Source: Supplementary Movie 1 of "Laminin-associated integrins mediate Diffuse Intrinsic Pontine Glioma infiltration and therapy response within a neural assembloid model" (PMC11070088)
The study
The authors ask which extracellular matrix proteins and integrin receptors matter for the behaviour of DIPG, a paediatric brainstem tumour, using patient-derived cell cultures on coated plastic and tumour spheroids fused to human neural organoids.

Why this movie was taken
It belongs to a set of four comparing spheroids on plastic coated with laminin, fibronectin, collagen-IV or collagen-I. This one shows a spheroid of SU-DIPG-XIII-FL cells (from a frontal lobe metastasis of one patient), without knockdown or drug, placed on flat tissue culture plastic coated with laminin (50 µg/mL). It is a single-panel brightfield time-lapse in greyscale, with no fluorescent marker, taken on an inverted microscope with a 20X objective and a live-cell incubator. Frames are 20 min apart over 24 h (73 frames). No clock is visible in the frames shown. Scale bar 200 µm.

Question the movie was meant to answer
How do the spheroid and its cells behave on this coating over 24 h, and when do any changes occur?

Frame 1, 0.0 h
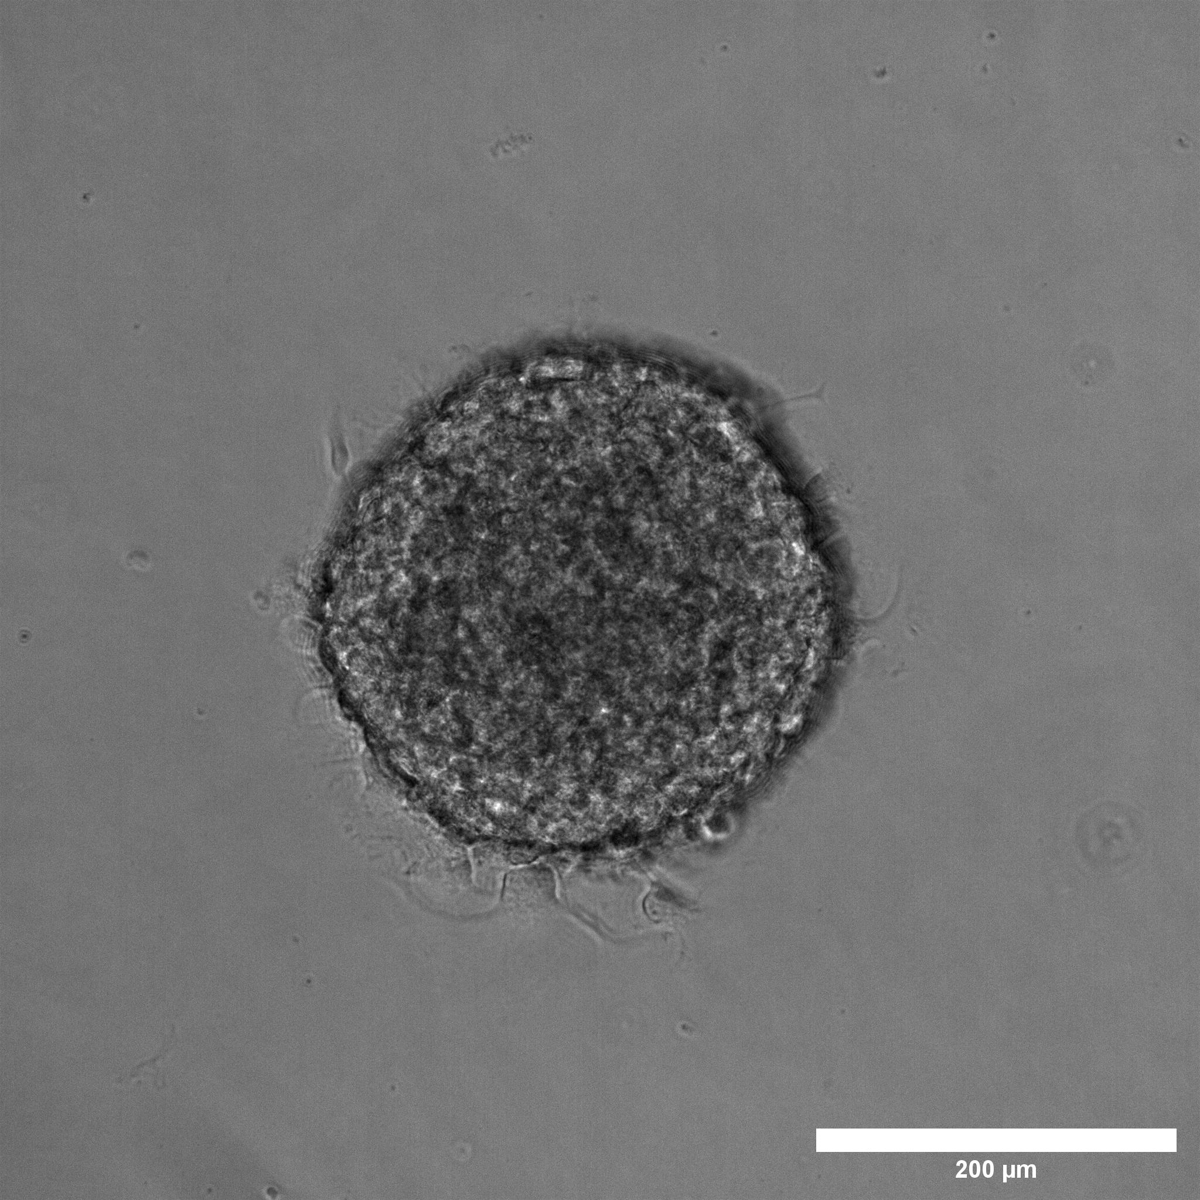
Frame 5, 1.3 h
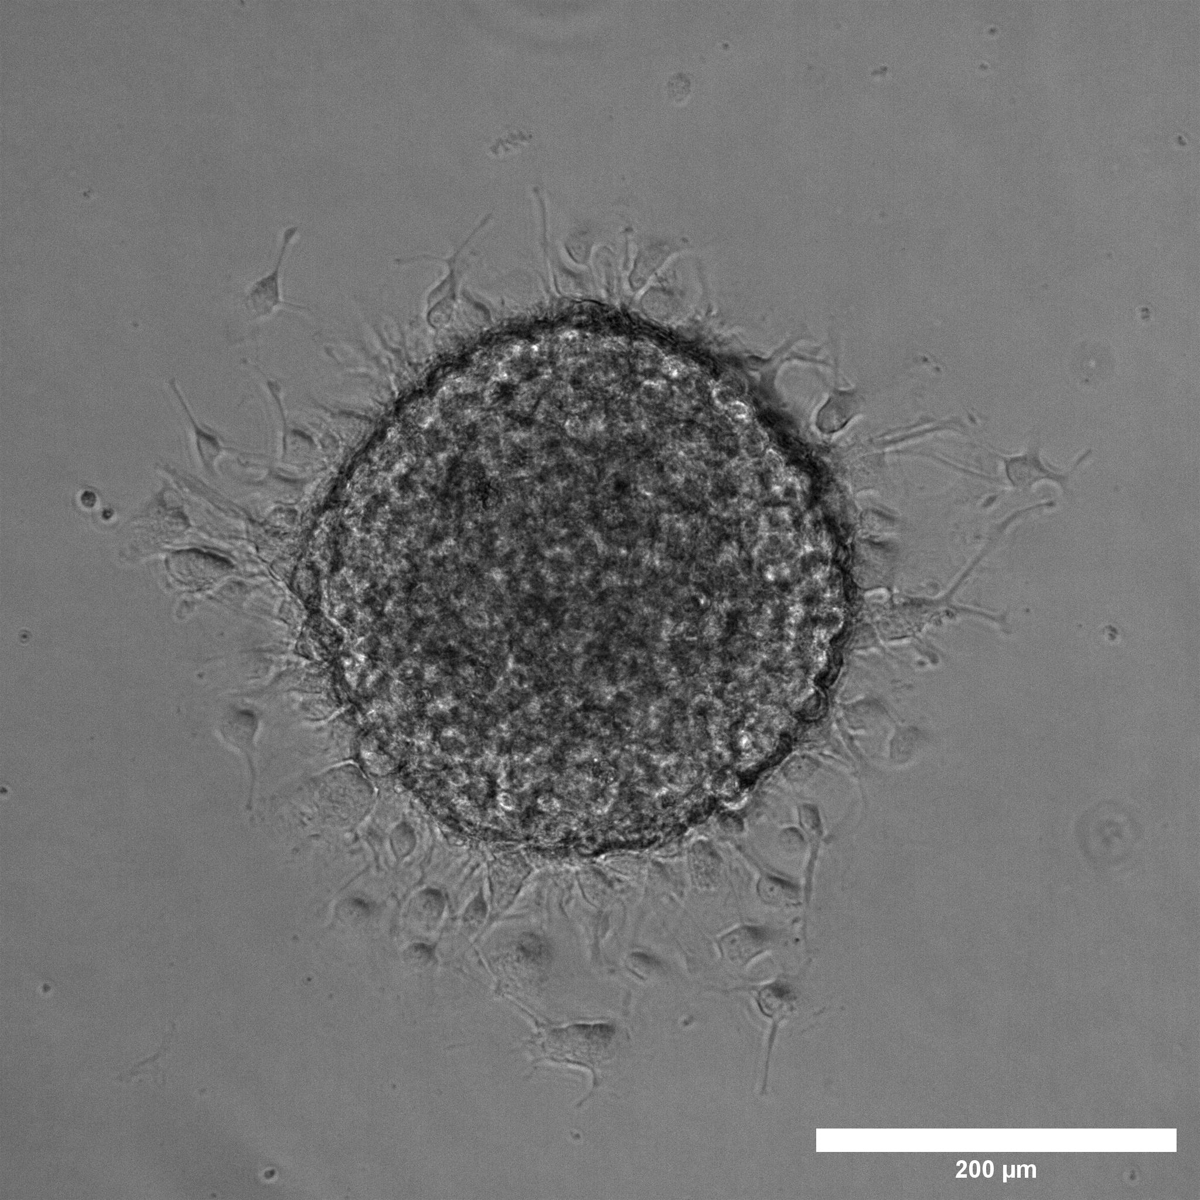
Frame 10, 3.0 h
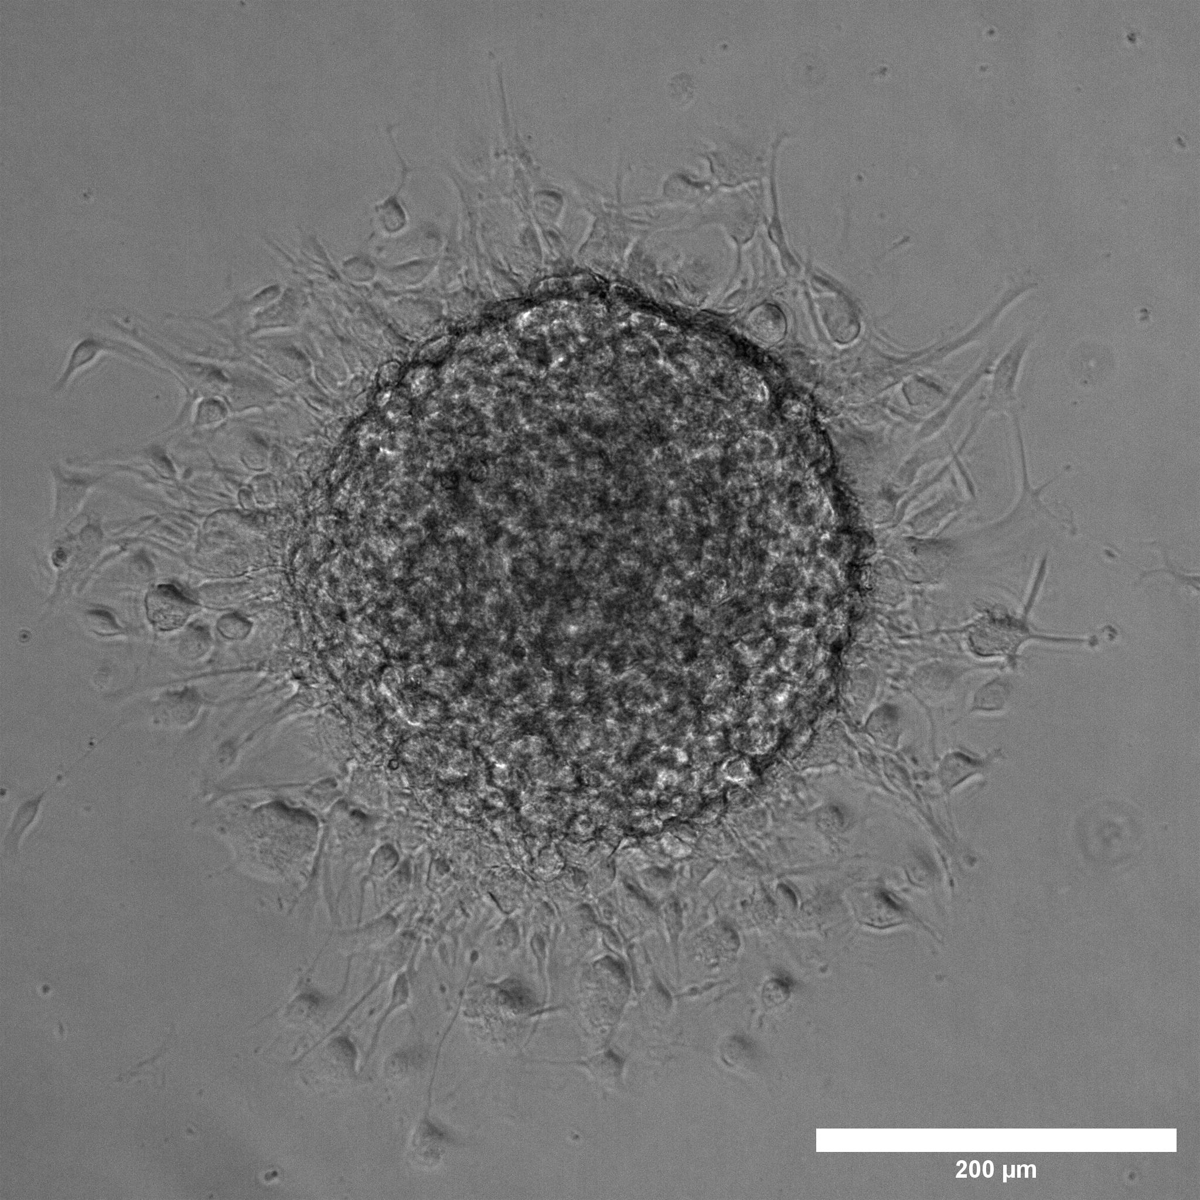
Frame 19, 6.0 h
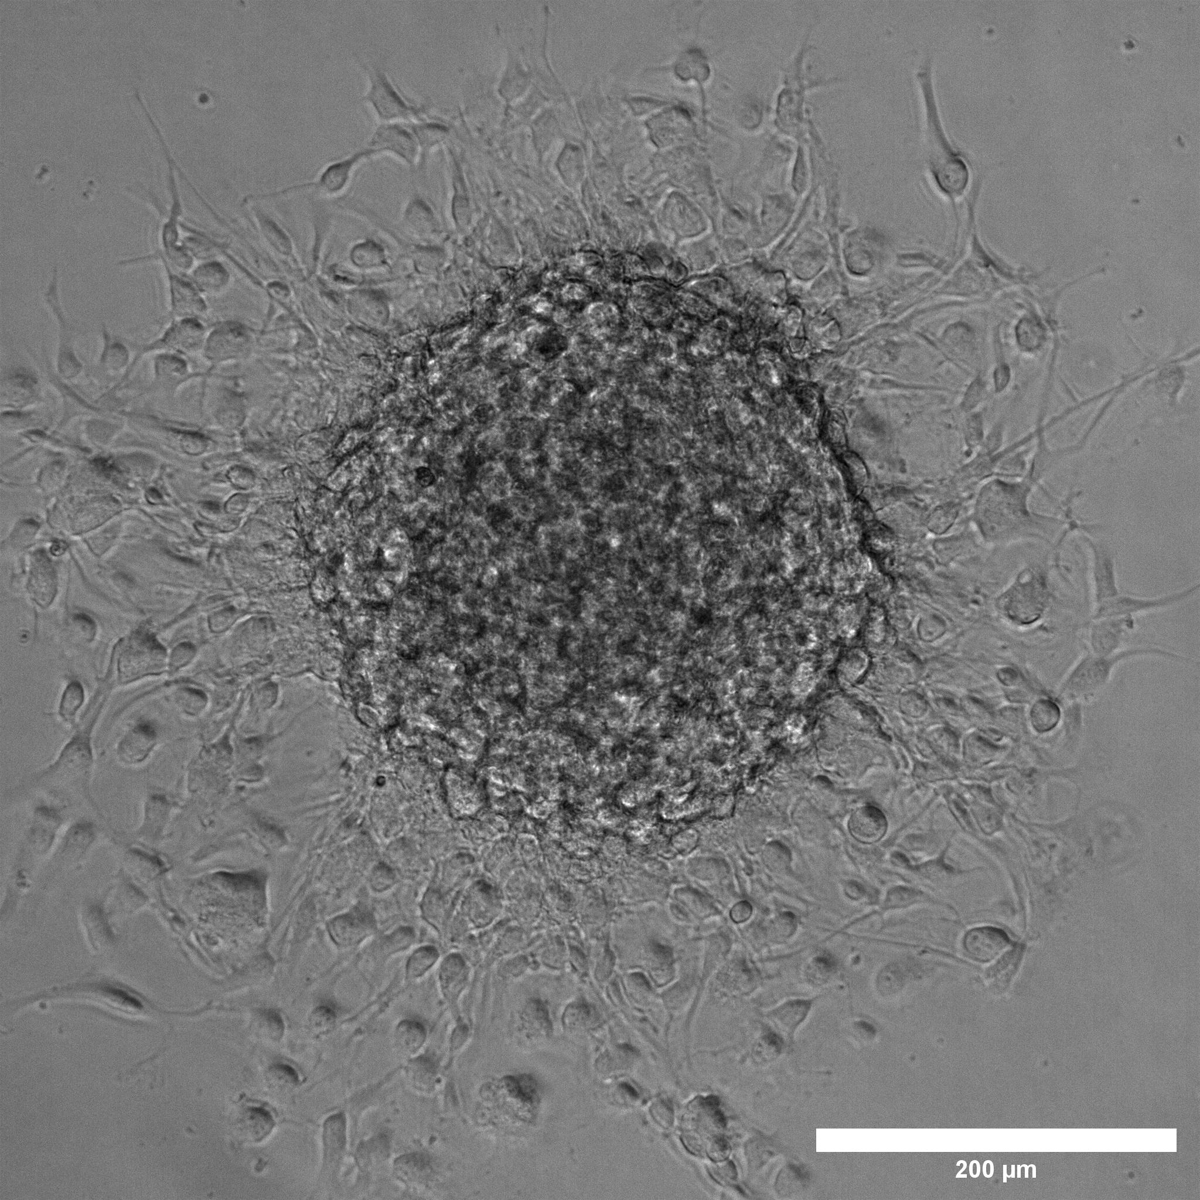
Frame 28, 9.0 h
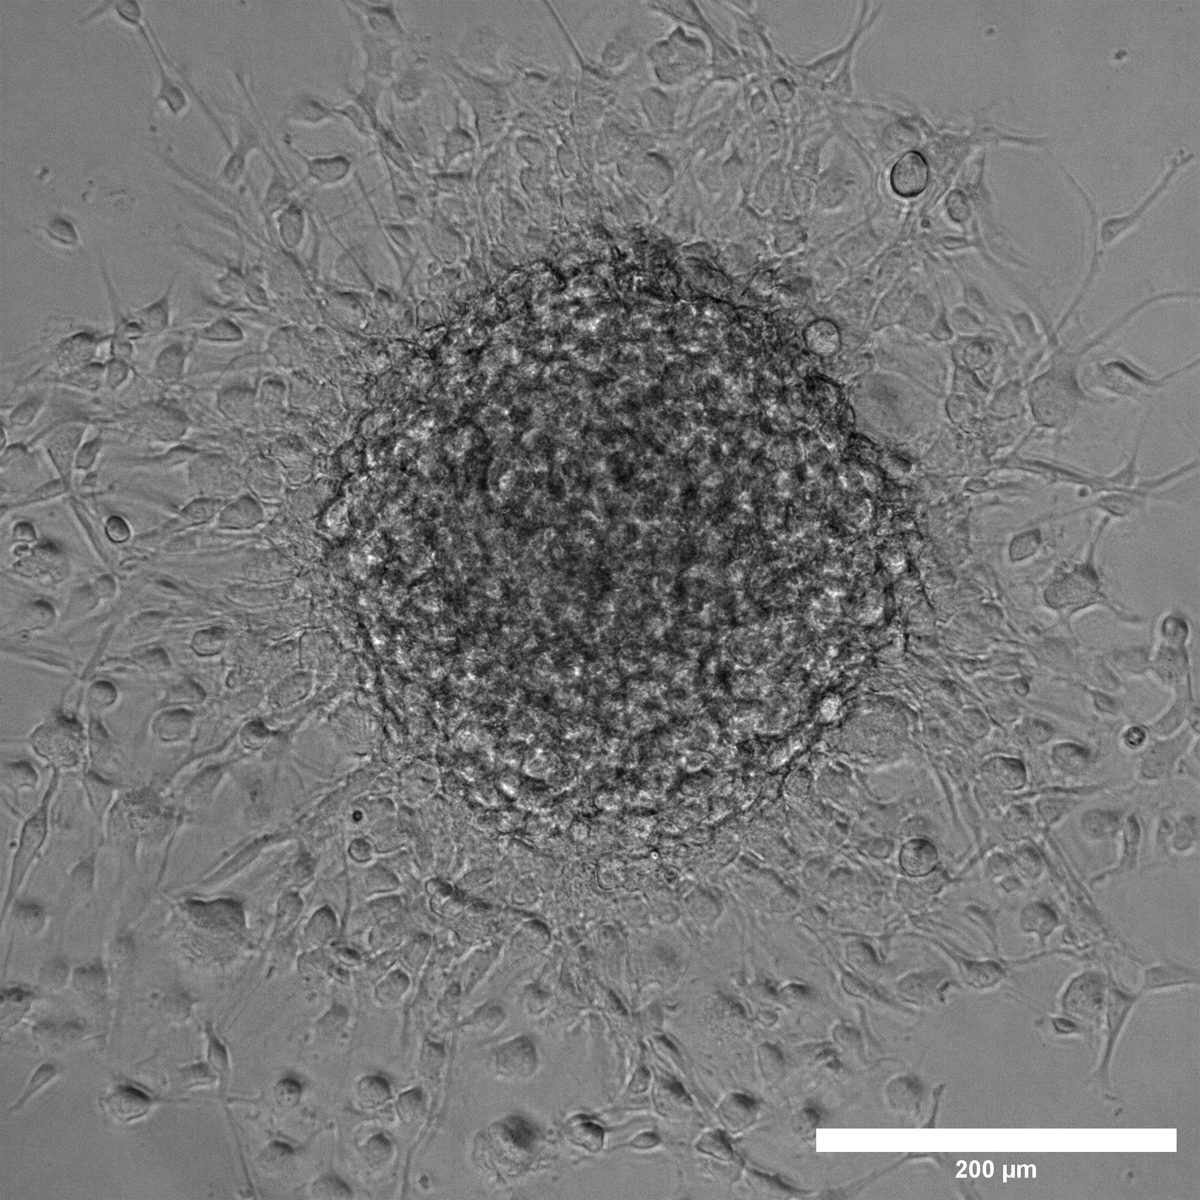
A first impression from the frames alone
The whole core translocates toward its overhanging side, away from the flank where cells first attached. Frames show the core centre moving tens of µm (about 60-75 µm by 24 h, most of it in the first 9 h) toward the upper right. The ball keeps its size, and marks on the plastic barely move early on. At 0 h the lower flank already carries lamellae, while the upper right edge has a broad blurred dark border, as if the ball overhangs there. That border sharpens and thins over the first hours. Inference: the ball may have touched down off-centre and then been towed by unequal rim traction, rolled, or tipped onto the overhanging side. Movement away from the first emigrants is not what simple towing by the most numerous leaders predicts. Emigrants could instead push off the ball, or fewer but better anchored cells could pull harder. Collective movement of the remaining mass is distinct from single-cell shedding and is not mentioned in the background.

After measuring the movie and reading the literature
Tumour ball creeps sideways while shedding cells
In the one laminin movie, the ball of brain-tumour cells that is shedding cells also shifts about 65 µm in a day, away from the side where cells first came out; the paper already describes a much stronger whole-ball "walking" on fibronectin.

What cannot be tested comes first. There is one laminin spheroid, no side view and no force measurement, so the cause of the motion, and any rule linking direction to landing or to first emigrants, is open.

The motion itself holds, in 1 of 1 laminin spheroid. The dense core left behind by emigrating DIPG cells moves 64.6 µm in 24 h, 36 right and 53 up. Texture inside the core moves 61 µm the same way, so more than the silhouette shifts. Specks on the plastic move no more than about 3 pixels (1.7 µm) in averaged frames, to about 12 h for the best and weakly to 20 h for one. Stage drift is not the main cause.

There are two phases. In the first 3 h the core goes straight up at about 7 µm/h while it flattens: radius grows from 152 to 162 µm and texture dilates. Later it creeps up and right at 3.4, then 1.8 µm/h. At time zero protrusions are strongly biased downward, opposite to the motion, and the halo evens out by 9 h. The dark overhang rim is widest at the upper right, but the difference is near the sampling step and is gone by frame 3. Against the first reader, size is not constant and early motion is up, not up-right.

I favour off-centre landing with settling and flattening, then slow creep under unequal rim traction, at about 50%. Texture keeping pace with the outline argues against rolling, but focal height is unknown. Poorly adherent balls on collagen-IV and collagen-I shift 45 and 36 µm on more wandering paths, so 65 µm is only modestly beyond ordinary drift.

Among five other movies, two show clearly directed whole-ball motion: fibronectin, 232 µm, and αV knockdown on mixed coating, about 140 µm. The paper names this on fibronectin: spheroids "walk", with the whole spheroid traversing the substrate, visible in Fig. 1c. For laminin the passages read mention only cell migration outward, quantified as area. Supplementary images were not viewed, only captions. Theory already separates centre-of-mass motion from spreading under unequal edge traction (PMC8786814).

So the laminin displacement is real and, in what I read, unremarked, but it is a weaker instance of behaviour the authors report on another coating. Its distinctive part, motion away from the first emigrants, rests on one spheroid. Replicates with landing asymmetry scored before direction would decide it.

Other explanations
1. Stage drift as main cause: about 2%. Marks move <=3 px to about 12 h; late evidence is weaker (one mark, sparse carpet).
2. Only the outline changes: about 8%. Texture moves 0.94 of the edge. But part of the first 3 h is one-sided spreading: top edge advances 34 µm, bottom retracts 13 µm.
3. Rolling: about 12%. Texture keeps pace with the outline, which disfavours it, but focal height is unknown, so it is not excluded.
4. Passive or random drift of a loosely held ball: about 25%. Collagen balls shift 36-45 µm. The laminin path is straighter (0.76 against 0.34-0.45), but the two were segmented by different methods and there is one ball per coating.
5. Recoil from emigrants, or a better-anchored minority pulling: untested. Emigrants move outward faster at bottom and down-left (12-14 µm/h) than up-right (3) at frames 7-19, but the up sector is 11 on 20 matches and sampling is selected.
Rivals overlap, so these are not exclusive.

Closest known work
Nearest: PMC11070088 (source, opened, passages read): same cells, whole-spheroid walking stated for fibronectin. What is left: an unremarked, smaller displacement on laminin during heavy emigration, in one spheroid.
PMC8786814 (opened, passages read): theory in which a cluster's centre of mass moves when traction differs between edges, separately from spreading; differs as a monolayer on a stiffness gradient.
PMC5691206 (opened, keyword passages only): aggregates spreading on adhesive substrates; translocation not found in those passages.
PMC12442610 (abstract only, not opened): active wetting of carcinoma spheroids; spreading rather than displacement.
From memory, not found or checked: work on spontaneously migrating aggregates ("running spheroids").

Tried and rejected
First segmentation by local contrast merged emigrants with the core (diameter 316 -> 396 µm), so a radial edge fit replaced it for the main movie only; the collagen and fibronectin paths still use the first method. An earlier version returned no output. Single-frame speck tracking was noisy and was redone on 3-frame means. Some out-of-focus marks in the collagen-I movie appear to shift up to 10-13 px, so part of its 36 µm could be apparent. In the αV movie one mark stays within 3 px, another weakly matched one moves 7 px. Carpet flow is sparse and biased, used only as a weak drift check. A common drift was rejected: balls move in different directions (laminin up-right, fibronectin up-left, collagens down-left).

